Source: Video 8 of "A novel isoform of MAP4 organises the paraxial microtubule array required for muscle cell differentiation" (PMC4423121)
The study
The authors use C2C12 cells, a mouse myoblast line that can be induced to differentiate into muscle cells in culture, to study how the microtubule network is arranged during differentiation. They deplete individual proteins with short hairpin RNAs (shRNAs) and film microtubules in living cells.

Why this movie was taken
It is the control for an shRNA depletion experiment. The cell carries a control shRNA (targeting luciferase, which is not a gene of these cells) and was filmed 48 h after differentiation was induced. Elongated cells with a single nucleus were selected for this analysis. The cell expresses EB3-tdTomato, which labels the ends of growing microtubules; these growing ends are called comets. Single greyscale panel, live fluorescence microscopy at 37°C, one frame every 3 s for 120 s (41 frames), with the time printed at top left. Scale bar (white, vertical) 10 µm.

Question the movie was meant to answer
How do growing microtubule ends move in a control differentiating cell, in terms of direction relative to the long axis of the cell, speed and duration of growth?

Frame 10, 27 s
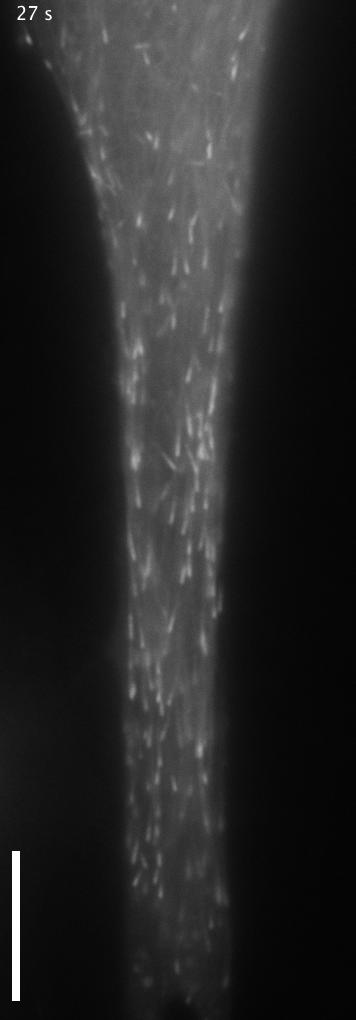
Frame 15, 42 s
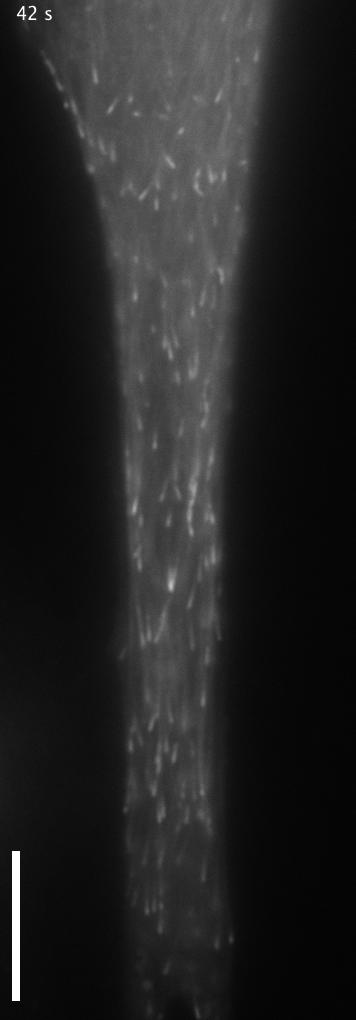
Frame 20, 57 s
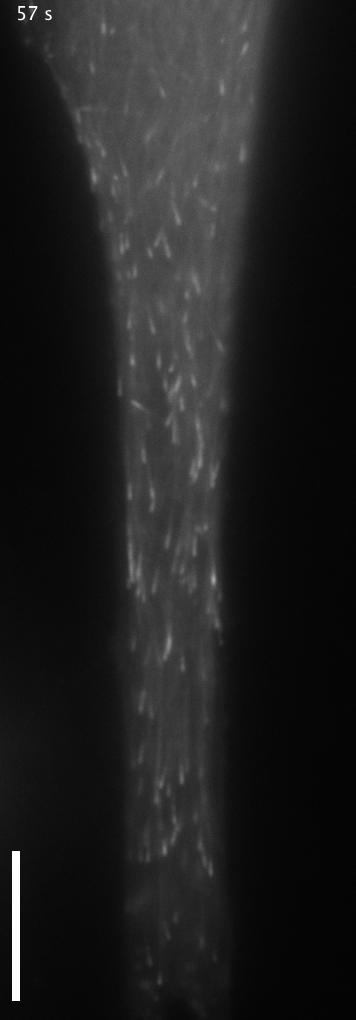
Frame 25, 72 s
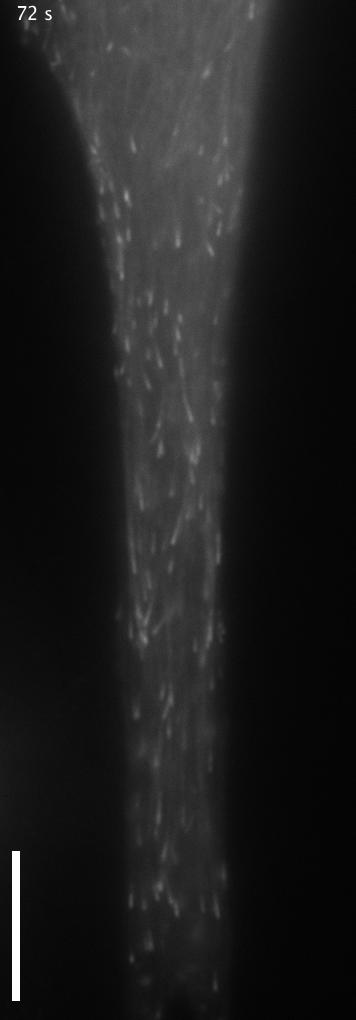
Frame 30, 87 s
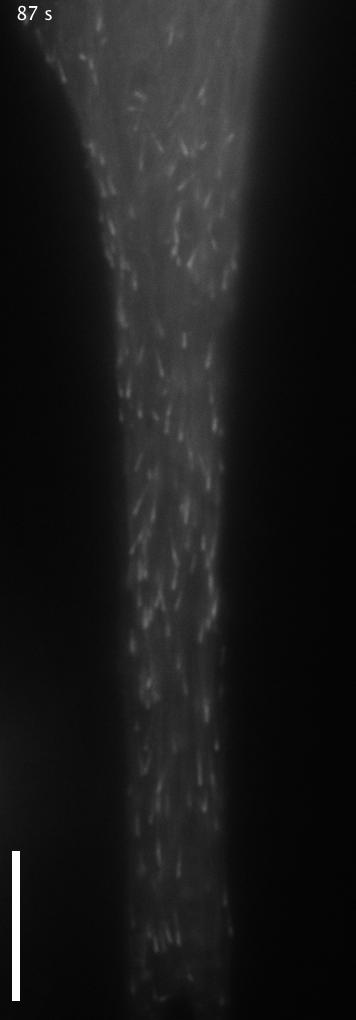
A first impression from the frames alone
Growing plus ends seem to travel in transverse cohorts separated by comet-poor gaps that move tipward with them. Seen in frames: comets are not evenly scattered. Rows spanning the process width are visible (two rows toward the far end at 48-51 s; comet groups level with each other on both sides at 60-66 s). Between 54 and 66 s a stretch past mid-process holds almost no comets and shows only faint parallel filaments; this gap appears to shift tipward at about comet speed. A second gap opens at the process base around 81-90 s. A crowd of short comets in the broad region at 42 s could be the source of a row at the base at 66 s, since the spacing fits about 0.25-0.3 µm/s. Comet groups also reach a similar mid-process level around 0, 36, 63 and 87-90 s. Inference: nucleation or rescue may come in bursts near the broad region, or ends may be released together, giving waves of growth in a non-centrosomal array. Chance clustering, or a fixed zone of focus or illumination, could mimic part of this.

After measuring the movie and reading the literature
Apparent waves of microtubule growth fit chance clustering
In this one muscle-precursor cell, growing microtubule ends sometimes line up in rows with empty stretches between them that drift toward the cell tip, but giving the same growth tracks random start times produces rows and gaps of about the same size.

The reader saw growing microtubule ends travel in rows with comet-poor gaps moving tipward, and suggested bursts of nucleation or rescue. First the limits: this is one cell and one movie, no other control EB3 cell exists, and neither the nucleus nor a second marker is shown. The cause cannot be tested.

The rows and gaps are visible. At 48-51 s two rows cross the far process, and the stretch behind falls to 9-13 comets against a mean of 17.9. Kymograph bands move at about comet speed. Drift and focus do not explain them.

Nearly all ends grow the same way, as the paper's track map shows, for a median of 18 s in my tracks. Any accidental cluster must then glide tipward. I gave all 535 stitched tracks random start times; the simulated movies showed similar oblique bands. Density variance exceeded this null in 0 of 3 zones. Well-separated comets were not level more often than expected in 0 of 4 zones showing excess. Left and right halves were not launched in step in any of 4 zones, and track starts were not bursty in any of 5.

Forcing half the tracks into periodic launches was detected in 87-97% of runs by phase variance, and two bursts in 67-90%; 30% synchrony was often missed. Strong process-wide waves are unlikely here; weak ones remain possible.

Several results lean the other way. The deepest gap is borderline, p = 0.06-0.09. The far part shows a left-right signal correlation of 0.20-0.24 at a 1-um offset and a path correlation at p = 0.05. Track ends at y 600-800 cluster in time, p = 0.042-0.055, one zone of five and uncorrected. Observed variance at the base and middle lies below the null, so the null may be too wide. These keep shared stopping or release alive as minor rivals.

In the one other EB3 movie, an oMAP4-depleted cell, level pairs were above the null in the tip zone by 3% and below it in the middle, so it settles nothing.

The passages and figures read report direction, speed and duration, not timing. The nearest opened paper shows microtubules shrinking together with actin waves in mast cells. Seen: rows and moving gaps. Inferred: chance clustering carried by aligned growth. Untested: mechanism.

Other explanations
1. Weak or occasional shared release, nucleation or rescue, mainly in the far part: about 10%. For: gap p 0.06-0.09, far-part correlations, rows at 48-51 s. Against: track starts not bursty in 0 of 5 zones, no level-pair excess. Track starts include reappearing broken tracks.
2. Shared endings (group catastrophe or leaving focus) near y 600-800: about 10%. For: ends clustered in time, p 0.042-0.055. Against: 1 of 5 zones, 30 uncorrected tests; chance groups arriving at a fixed edge would also end together.
3. Fixed zone of focus, illumination or bundling: may add to the recurring mid-process level, not to moving bands. For: mean comet signal drops near y 640-660; 39 track ends at y 600-650, 15 in the next 50 px. Against: 800-850 has as many (40), and the bands move.
4. Drift, focus jump or light-induced synchronisation: under 5%. Drift under 2 px, no sharpness jump, smooth bleaching; the far band is already present near the movie start.

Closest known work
PMC10985548 (passages opened), nearest: in mast cells, EB1-tagged microtubules shrink together as N-WASP/actin waves arrive. Same: collective behaviour of ends. Differs: cell, cortical waves, demonstrated with markers. Nothing established is left as new here.
PMC1971230 (passages opened): EB3 in myoblast elongation; no cohorts in the passages returned.
PMC5640514 (one passage opened): EB1 comets near myotube nuclei; no bursts in it.
PMC8606533 (abstract only): EB3 growth-rate variability.

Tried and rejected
- Raw level-pair excess (p 0.047, 0.027) vanished on normalising to pairs further apart axially, so it reflects changes in comet number.
- 4-5 um pair excess: zones disagree in lag and that null was narrowed by symmetrising.
- Diffuse tipward bands fit blur from out-of-focus comets as well as a polymer front; not used.
- Clustered track ends: kept as a rival, not a finding.
- Broken tracks were stitched, 710 to 535, since shifting fragments would favour false waves.
- Correction to my earlier draft: a remark on frames 32-33 of the base gap was wrong and is removed; y 600-650 is not the only peak of track ends.

